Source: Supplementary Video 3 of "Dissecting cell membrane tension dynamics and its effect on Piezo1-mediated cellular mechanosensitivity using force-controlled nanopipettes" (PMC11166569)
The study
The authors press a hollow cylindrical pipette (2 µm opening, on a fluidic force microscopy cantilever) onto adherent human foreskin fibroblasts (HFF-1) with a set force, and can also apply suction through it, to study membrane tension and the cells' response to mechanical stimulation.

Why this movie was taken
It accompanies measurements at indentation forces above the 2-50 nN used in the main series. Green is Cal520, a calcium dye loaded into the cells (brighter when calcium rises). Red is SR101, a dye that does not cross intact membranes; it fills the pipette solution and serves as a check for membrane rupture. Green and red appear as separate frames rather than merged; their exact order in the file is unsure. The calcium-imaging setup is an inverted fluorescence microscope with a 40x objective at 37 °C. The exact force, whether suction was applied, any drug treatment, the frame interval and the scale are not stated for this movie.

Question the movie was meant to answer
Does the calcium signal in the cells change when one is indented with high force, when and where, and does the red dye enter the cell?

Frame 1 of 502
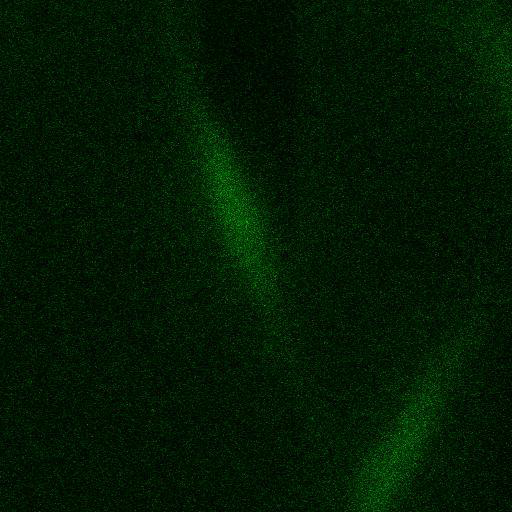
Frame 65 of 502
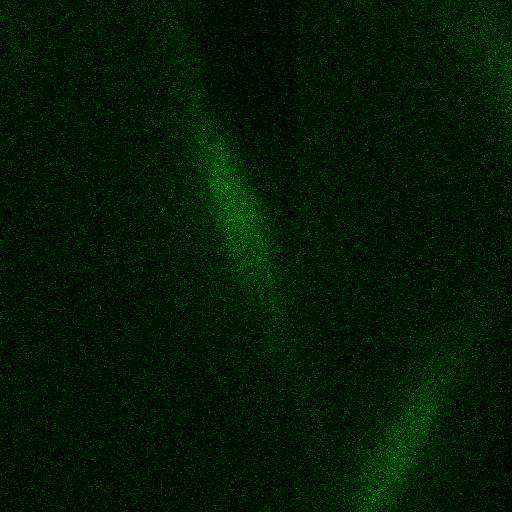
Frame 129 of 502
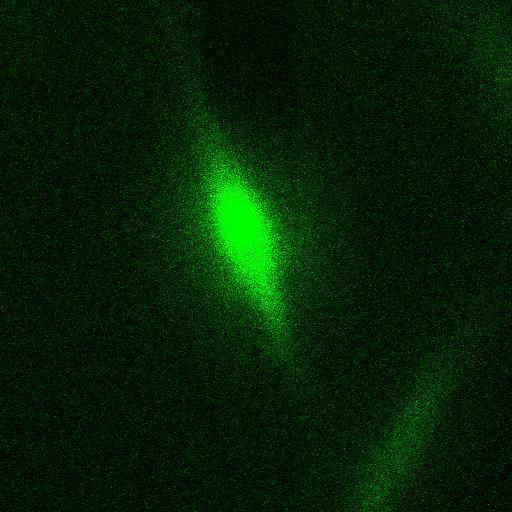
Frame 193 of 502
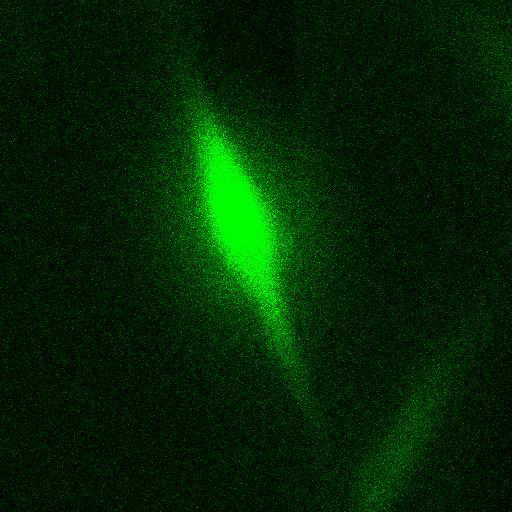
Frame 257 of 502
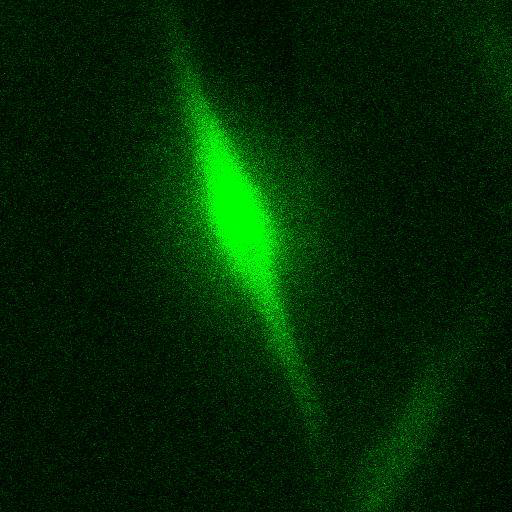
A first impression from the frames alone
A slow local loss of Cal520 signal precedes an abrupt calcium rise at the same spot. Seen: the notch deepens gradually from about frame 30 while the rest of the cell stays at rest, then Cal520 begins to rise at frame 77 and more than doubles locally by frame 80. Inference: the cell tolerates growing deformation until a threshold is crossed. That threshold could be gating of channels such as Piezo1, store release, detachment of membrane from cortex, or a small tear. A gradual load giving an all-or-none local onset is the most informative feature of the movie, but reading the notch as contact remains an inference because a tip shadow could contribute.

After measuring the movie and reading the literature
Dye thins under a needle before calcium rises
In one fibroblast (1 of 3 movies), the calcium dye faded for about two to three seconds at the spot where a hollow needle was being lowered, most likely because the needle pushed dye aside, and then calcium jumped at that same spot within one frame.

This is one cell and one event: the dip appears in 1 of 3 movies, and in neither of the two others, which used 25 nN plus suction. The decisive test, lining the signal up with this cell's force trace, cannot be run because that trace is not published.

What is seen is solid. A spot about 3 µm across, under the free end of the cantilever, loses up to 18% of its Cal520 signal before any calcium rise there; none of 99 control discs elsewhere in cells matches it. The fade is a ramp, starting between frames 9 and 29 and ending between 61 and 77. Calcium then starts sharply: frame 76 is at dip level, frame 77 is 18 standard deviations above it, and the local signal has more than doubled by frame 80. The rise spreads outwards from the same point while the neighbour stays flat.

The cause is inferred. The likeliest is that the tip pushes dye-filled cytosol aside. The surround brightens, medium beside the cell barely changes, and a hole reappears within the calcium signal, like the dark hole in the paper's confocal Fig. 1g at 100 nN. The duration fits 1 µm/s approach and about 2.2 µm depth at 50 nN.

Several results count against this. SI_5b puts depth near 2 µm already at 25 nN, yet Video 1 shows no dip although an injected 18% dip is recovered. In Video 2 a bright spot at the tip brightens instead. The surplus around the dip is about a third larger than the loss, so a faint early calcium signal there is possible. The centre briefly outshines its ring at onset. The SI gives contact and onset the same second; that can mean reaching set force, or first touch. I therefore lower displacement to about 75% and keep tip approach as a real rival.

Whether a threshold is crossed, or calcium merely lags the set force, is untested. So is the channel: Piezo1 rests on the paper's population data at another stimulus. A small resealed tear is not excluded; no cell-shaped red stain was found, without a positive control, and the authors call the cell intact.

The source paper is the nearest known work, with all-or-none responses by force in SI_4b; related AFM studies are similar. What remains new is small: in this cell, a descent the authors call unseen probably leaves a visible trace in the dye.

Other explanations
(1) Approach or shadow effect of the tip without contact, about 18%. For: SI wording 'contact... start of fluorescence' at 00:03; light is lower under the cantilever (about 15 against 23); one medium region falls by 2 standard errors (-0.64 ± 0.32); no dip in Video 1. Against: the spot's loss (10, over 12 at centre) exceeds that whole medium deficit, the surround brightens, and the hole returns after onset. It may explain the earliest part of the dip.

(2) Local calcium fall or quenching, about 4%. Against: tip-sized footprint, bright surround.

(3) Bleaching or drift, under 3%. Against: neighbour and body flat.

For the calcium step, separately:
(4) Small resealed tear, about 15%. For: abrupt, large, still bright at frame 321. Against: no cell-shaped red stain (correlation -0.17 to 0.10; no positive control run on Video 2), neighbour silent, SI classes the cell intact.
(5) Store release or membrane-cortex detachment as trigger, about 15%. Against store release alone: the calcium-free result, at another stimulus.
(6) A delay after reaching set force rather than a threshold: equally compatible with the pixels.
(7) A weak early calcium rise in the surround (about 3%) instead of displaced dye: not separable with one dye, and it would mean the cell was not silent.

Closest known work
Nearest: PMC11166569 (source, opened): same cell, local onset, force-dependent all-or-none response, dark hole after onset. Left as new: only the gradual pre-onset fade and its timing in this one cell.

PMC4168753 (opened in passages): AFM indentation of fluo-4 osteoblasts; calcium at the probe periphery beginning at contact, and a delayed global rise after micro-injury. Same: local origin, fluorescence timed against force. Differs: there sub-rupture responses stay local and start at contact. Its delayed global response is on the side of injury, which counts somewhat against my non-rupture reading.

PMC11074268 (opened in passages): cardiac fibroblasts under an AFM bead; none responding below 100 nN, half at 300 nN. Same: force threshold in fibroblasts. Differs: stepped forces, 5 µm bead; no dip in the passages read.

PMC11734767 (opened in passages): Piezo poking currents; threshold taken as displacement at current onset. Differs: patch clamp, no imaging.

Searches aimed at dye displacement or contact-site signal loss gave nothing closer; that search matches only titles and abstracts.

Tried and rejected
Rejected: bleaching, drift, duplicate frames, early saturation; a step-like dip; a chance dark spot (99 discs).

Weakened, not excluded: tip shadow.

Came out against my reading: no dip in Video 1, with injections recovered, although SI_5b predicts about 2 µm depth at 25 nN; no dip in Video 2, where the spot brightens; surround surplus larger than deficit; centre/ring 1.10 at onset; no clear hole in Video 1's rising phase; slow rise of the surround.

Not used: red plume as contact point, since its peak moves along the cantilever after lift-off; wave speed, about 45 falling to 7 µm/s with distance, threshold-dependent.

Not run: red-stain correlation on Video 2 as positive control. Cannot be run: force alignment, repeat at 100 nN, channel knockdown.

